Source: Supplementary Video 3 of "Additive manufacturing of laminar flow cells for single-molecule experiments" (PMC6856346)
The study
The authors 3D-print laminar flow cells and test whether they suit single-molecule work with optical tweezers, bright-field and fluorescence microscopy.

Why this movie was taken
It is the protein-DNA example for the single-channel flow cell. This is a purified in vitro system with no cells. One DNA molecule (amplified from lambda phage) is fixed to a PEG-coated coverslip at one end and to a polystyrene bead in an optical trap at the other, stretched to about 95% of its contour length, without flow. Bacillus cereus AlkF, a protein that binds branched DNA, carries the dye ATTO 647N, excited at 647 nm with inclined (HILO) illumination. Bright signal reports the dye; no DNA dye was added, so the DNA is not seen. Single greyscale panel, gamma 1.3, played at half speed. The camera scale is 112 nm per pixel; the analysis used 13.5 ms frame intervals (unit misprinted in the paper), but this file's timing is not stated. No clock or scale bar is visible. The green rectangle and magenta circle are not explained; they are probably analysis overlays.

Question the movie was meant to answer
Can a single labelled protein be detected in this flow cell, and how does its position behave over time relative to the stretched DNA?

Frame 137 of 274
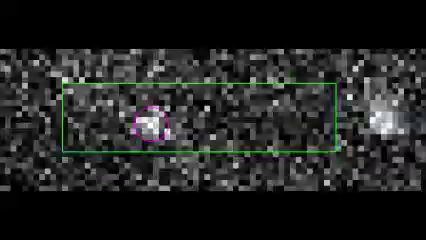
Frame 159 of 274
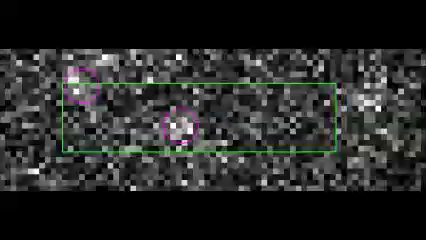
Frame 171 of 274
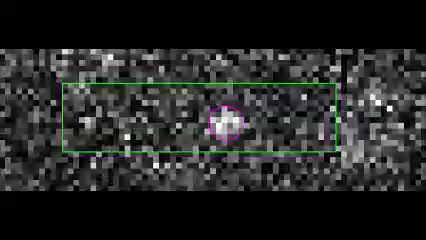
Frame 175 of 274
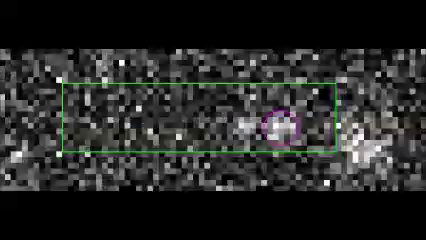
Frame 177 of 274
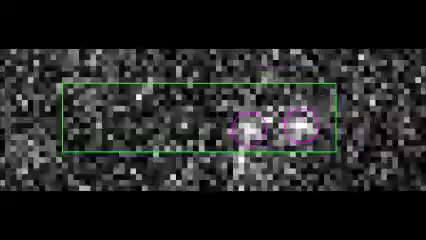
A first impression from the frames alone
A diffusing AlkF stays almost still for about 0.2 s, then moves off again. Frames and notes: AlkF shifts no more than about 0.15 µm per frame for some 15 frames (nearly the same place at frames 141 and 149), then moves outward by frame 157. The apparent diffusion coefficient falls about twenty-fold, to near 0.05 µm²/s if frames are 13.5 ms apart. The spot stays compact, so poor signal does not explain it. Established: AlkF has fast and slow scanning modes linked to its positively charged β-hairpin (PMC8282808). Inference: this is a slow-mode spell or a hold at a nick, lesion, surface contact or DNA end. The drop is larger than the roughly eightfold mode difference reported there, which leaves room for a static hold.

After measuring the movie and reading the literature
A sliding repair protein briefly stops moving
One fluorescent AlkF protein sliding quickly along a stretched DNA molecule almost stopped once, for about 0.2 s, at the furthest point it reached, and then slid away again, much as a slow-scanning mode already described for this protein would look.

What would settle the cause cannot be run here. The DNA is unstained, so its ends are not visible; the hold happens once, in one molecule; no other movie shows AlkF on DNA.

AlkF is a DNA-binding protein that slides along the double helix by thermal motion. One labelled molecule wanders over almost 3 um. The first reader saw it stop around frames 136-152.

The stop is real. For 17 frames the spot stays within 0.16 um; a typical 17-frame window covers 0.78 um, and the next stillest separate window 0.50 um. Typical step size falls from 0.18 to 0.04 um, a twenty-fold drop in apparent diffusion. A two-state model, not told where to look, picks exactly these 16 of 229 steps. Two localisation methods agree, the spot is not dimmer or wider, and no frames repeat. Simulated single-speed walkers at realistic speeds are this still in 0.6% of tracks or fewer. One formal score disagrees: BIC prefers a single state for the whole track, while AIC and simulation prefer two. With one short episode, that is a caution about calling it a separate state, not about the stillness.

Whether the protein is fixed or creeping is unresolved. Slight outward drift looks significant over the full interval, but not when a few frames are trimmed.

The place is suggestive, not established. If the DNA is the 12 kbp product that these primers give in the group's other papers, the glass-anchored end would lie near the hold. But the bead fit shifts by about 0.3 um, the authors' rectangle extends 1.7 um further, Fig. 1d suggests longer DNA, and transverse scatter does not shrink as it might near an anchor.

The simplest cause is the slow scanning state already published for AlkF and tied to its charged hairpin (PMC8282808). That is an inference; no mutant or slow-mode value was compared. The argument that twenty-fold exceeds the published eightfold is weak, because this molecule's fast phase is quicker than the paper's mean and eightfold compares population averages.

The source paper already draws this trajectory, plateau included, in Fig. 1e, but the AlkF passages discuss only Brownian motion with one diffusion constant. Its step histogram is itself sharply peaked, as mixed mobilities would give. This is one clean example of a known behaviour. What remains new is only a question: did it stop because it reached the end?

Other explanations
Some overlap: slow mode could also act at an end.
1. Retention at, or glass contact near, the anchored DNA end (about 35%). For: primers match the group's 12 kbp product, about 3.88 um at 95%; with the bead edge at 343 px the end falls near x = 146, hold at 152. Against: the bead fit is unstable (edge 342-359 px, so end about 145-162); the authors' rectangle begins 1.7 um further left (x = 62); Fig. 1d line and YOYO DNA look about 5 um or more; transverse spot scatter is not reduced here (35 nm against 27-34 nm elsewhere), although localisation error may hide this.
2. Static hold at an internal nick, lesion or branch (about 10%). For: AlkF binds branched DNA; a fixed spot is not excluded after trimming the interval. Against: nothing independent marks a site; no return visit.
3. Chance in single-mode diffusion, with or without a reflecting end (about 4%). 5e-5 to 6e-3 at D 0.7-1.1; BIC prefers one state; a movie chosen for display weakens the p values.
4. Artefact (about 1%): repeated frames, tracker lock, blur. Excluded by checks.

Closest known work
PMC8282808 (opened), nearest: same group, protein, primers and assay. 659 AlkF trajectories, bimodal scanning, HMM fast/slow ratio 8.25, lost in the beta-hairpin mutant; precision 18.7 nm. Same: slow spells within fast scanning. Left over here: only that this single spell lies at the extreme of the molecule's range; the passages read do not place slow spells relative to DNA ends.
PMC6300609 (opened, passages): EndoV and OGG1 on the same 12 kbp DNA, three EndoV modes; other proteins.
PMC7069974 (opened, passages): XPA alternates pauses and 1D diffusion and calls end-binding a common feature of DNA-binding proteins; other protein, longer pauses.

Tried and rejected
Repeated or frozen frames: none. Tracker lock: Gaussian fits show the same hold. Poor signal: brightness and width normal. Ordinary diffusion against a reflecting end: rare in simulation at D 0.7-1.1. Second slow spell in this movie: none in the HMM.
My own claims withdrawn or weakened: 'not perfectly static' depends on the interval chosen; bead edge at 343 px is only one of several fits; the HMM gain does not survive BIC; the anchored end as leading explanation is lowered. Anchor position from Video 2: pixel scale could not be recovered.

